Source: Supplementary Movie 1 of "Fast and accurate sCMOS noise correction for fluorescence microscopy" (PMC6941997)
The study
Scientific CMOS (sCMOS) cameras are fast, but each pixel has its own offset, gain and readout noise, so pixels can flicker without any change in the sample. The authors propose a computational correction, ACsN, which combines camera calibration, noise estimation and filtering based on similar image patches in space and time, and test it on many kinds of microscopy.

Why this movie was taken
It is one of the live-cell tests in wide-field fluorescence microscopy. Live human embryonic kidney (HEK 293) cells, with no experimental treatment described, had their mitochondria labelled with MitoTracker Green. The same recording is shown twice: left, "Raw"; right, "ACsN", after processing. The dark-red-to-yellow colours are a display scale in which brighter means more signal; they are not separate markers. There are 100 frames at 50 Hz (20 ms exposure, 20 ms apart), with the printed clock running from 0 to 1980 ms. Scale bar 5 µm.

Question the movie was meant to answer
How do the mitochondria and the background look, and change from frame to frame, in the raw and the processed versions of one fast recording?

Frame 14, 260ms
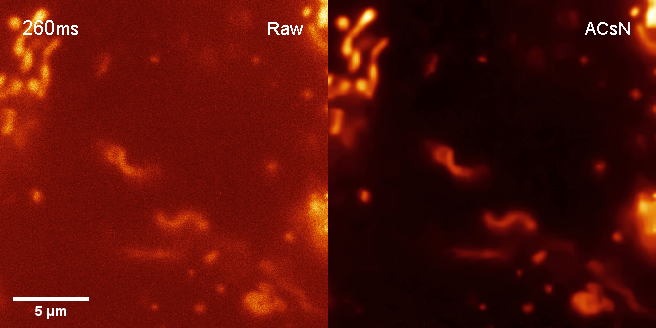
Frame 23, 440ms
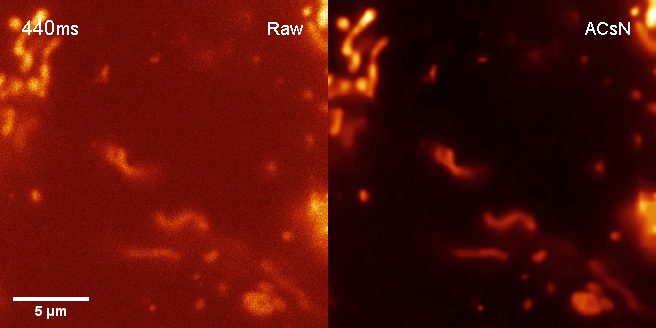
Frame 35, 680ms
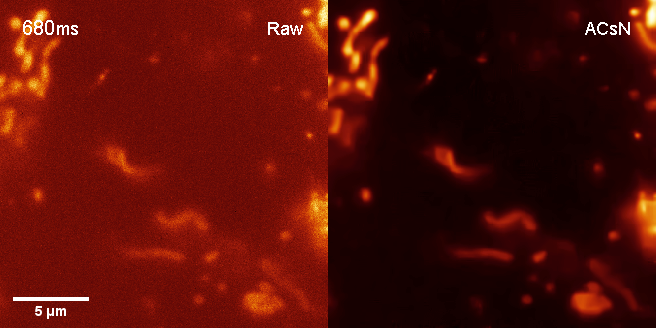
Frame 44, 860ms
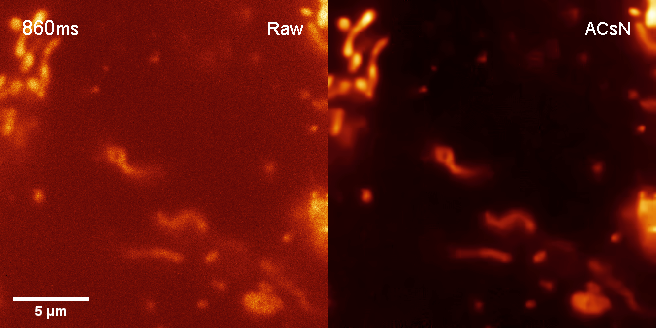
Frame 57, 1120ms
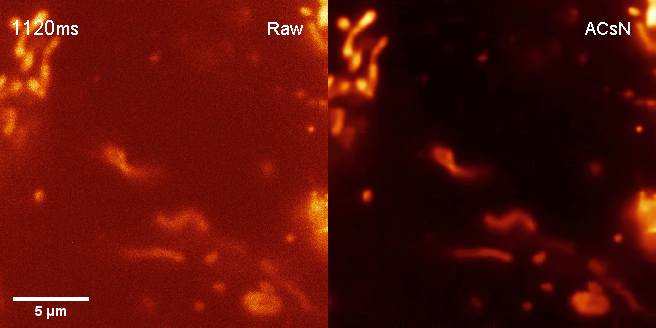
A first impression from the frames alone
Sudden parting along the organelle's own axis, with the remaining dot following and stopping near the pre-split position. Seen: from about 380 to 780 ms the bright centre creeps about 0.6 µm (roughly 1.6 µm/s), and the streak points along its travel. Between 780 and 840 ms the leading dot jumps about 0.6 µm (by-eye estimate near 10 µm/s) and keeps moving before it hazes out. The other dot stays put until about 860 ms. It then moves about 0.9 µm the same way and nearly stops, close to where the bright centre sat before separation. Inference: a leading end pulled along a track, a thin link that stretches or yields, and a trailing body drawn after it would give this order. A membrane tether too dim to see would do so; in other cells motors pull thin tubules from mitochondria. Earlier notes raised a hidden tether but did not link the slow creep, the axis alignment, the jump and the delayed follow-up. Two unrelated bodies in one local flow, or tilt of a body crossing the focal plane, remain possible.

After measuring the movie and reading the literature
One bright mitochondrial spot darts off, another follows
Once in a 2-second movie, the bright front spot of a small mitochondrion-like body darted away at about 10 µm/s while its small rear spot slipped slightly backward, paused about 0.1 s, then followed along nearly the same line and slowed; whether the two spots were ever joined is not shown.

First, what speaks against the interpretation. No link between the two parts is visible at any time. The brightness between them fades as they part, but two unlinked blurred dots predict the same fading. Afterwards any labelled bridge is at most about 8% of the rear dot. Two lobes are present from the first frames. A tether would need an outer-membrane label and fast volumetric imaging, which cannot be run here.

The movement itself is real, in one event. In the raw movie the bright front of a small mitochondrion-like body creeps at about 1.3 µm/s, then from about 780 ms leaves at about 10 µm/s. The small rear dot stays behind until 880 ms, jumps 0.31 µm in one frame, slows with a time constant near 115 ms, and ends about 0.2 µm from where the bright centre had been. Velocities match best at a lag of 80-100 ms, although this reflects just one jump each. Stationary mitochondria do not jump, but edge rods shift by up to 0.8 pixel.

One detail was missed by the first reader: as the front leaves, the rear dot slips backward by about 0.15 µm. A bright bridge could bias the fit by up to 1 pixel, so only about half of this is secure by fitting; an edge measure that needs no fit also retreats by 2-3 pixels. Opposite movement at that moment suggests the parts, or a filament carrying them, were under tension. It argues against simple common flow, and against a rope that was already taut.

The later follow-up could come from a surviving thin tether, a second anchor giving way on the same track, or movement of a shared filament. The haze of the front stays about 1.7 µm from the rear dot while both move, which suits a tether, but the front is out of focus and its depth unknown. Such speeds exceed usual motor walking, so motors alone do not explain the fast phase.

Concordant pairs: 1 in the main movie among 14 flagged runs, 0 in the one other HEK movie with 6 flagged runs. Single fast runs are thus not unique; the pair is, in this small sample.

The paper enlarges this object in Fig. 2i-n at three times to show denoising; the passages found do not describe its motion. The nearest opened work, force-driven tail-autotomy fission (PMC10998583), shows a visible tubule and true disconnection. What remains new is only the fast order of jump, slip, pause and follow-up, seen once. I judge coupling before parting about even odds, and a pulling tether possible but unproven.

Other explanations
(1) Two bodies on one track or moving filament, with successive release of separate anchors and no membrane link: about 35%, close to the main reading. For: no bridge, saddle matches two dots, two lobes from frame 1, fast single runs elsewhere. Against: the backward slip coincides with the front's departure, though a shared filament recoiling could also do this.
(2) Local flow, or loosely held fragments in thin cytoplasm or outside a cell: about 15%. For: strong 3D motion in a sparse area; edge rods shift up to 0.8 px. Against: rear dot moves the other way while the front travels 1 µm.
(3) Tilt or focus crossing: about 15% as the main cause, and certainly contributing to the front's haze. Against: both dots stay sharp (sigma 2.6-2.9 and 1.6-2.0 px) in frames 40-44 while parting from 0.7 to 1.6 µm; a rigid tilt does not give a later rear jump.
(4) Free thermal motion of unrelated bodies: about 5%. Five nearly equal, aligned 0.2 µm steps after slow creep are unlikely. A matching second run by chance is near 1%, a rough inference from a check that assumes independent runs.
(5) Denoising, stage jerk, repeated frames: below 2%; seen in raw, stationary regions do not jump.
Percentages are approximate and overlap, as tilt can accompany any of these.

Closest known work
Nearest opened: PMC10998583 (passages), tail-autotomy fission. Same: axial pulling, extension and disconnection of mitochondrial parts. Differs: outer-membrane label, tubule seen, fission established; the passages read report no backward slip or delayed follow-up at 20 ms.
PMC7478960 (opened, passages): KIF5B-driven tubulation, tubules 80-350 nm. Differs: visible tubule; no jump and follower in the passages read.
PMC5679753 (opened, passages): force-induced fission; in DRP1-deficient cells thinned mitochondria lost much matrix signal yet stayed connected, so a dark gap does not prove separation. Differs: external force, seconds to minutes.
PMC10008531 (opened, passages): microtubule jitter transmitted to mitochondria, 0.1-1.96 frames/s. Differs: no parting. It supports the shared-filament rival.
PMC13627768 (opened, one passage): pearling review; no matching event found.
Mahecic 2021 (cited in PMC10998583, not opened): membrane tension and fission, a lead only.
Left as new: only the 20-ms sequence of jump, backward slip, pause and follow-up, in one event.

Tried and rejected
'Visible link vanishes in 60 ms' and a pinching/fission reading of it: withdrawn, because two unlinked blurred dots predict the same saddle. Bias test without a bridge was inadequate; repeated with bridges of 10-30 units, giving up to 0.96 px bias and shrinking the secure slip to about 1 px by fit. Box flux: negative, unusable. Leading fits after frame 48: width at its limit, replaced by haze centroids. Small reference dot by phase correlation: failed. Late-frame background leaves a hole that biased bridge profiles; redone with flanking strips. Nearest-neighbour tracking may swap dots, so run counts are rough. Montage in a check had a poor raw display range.

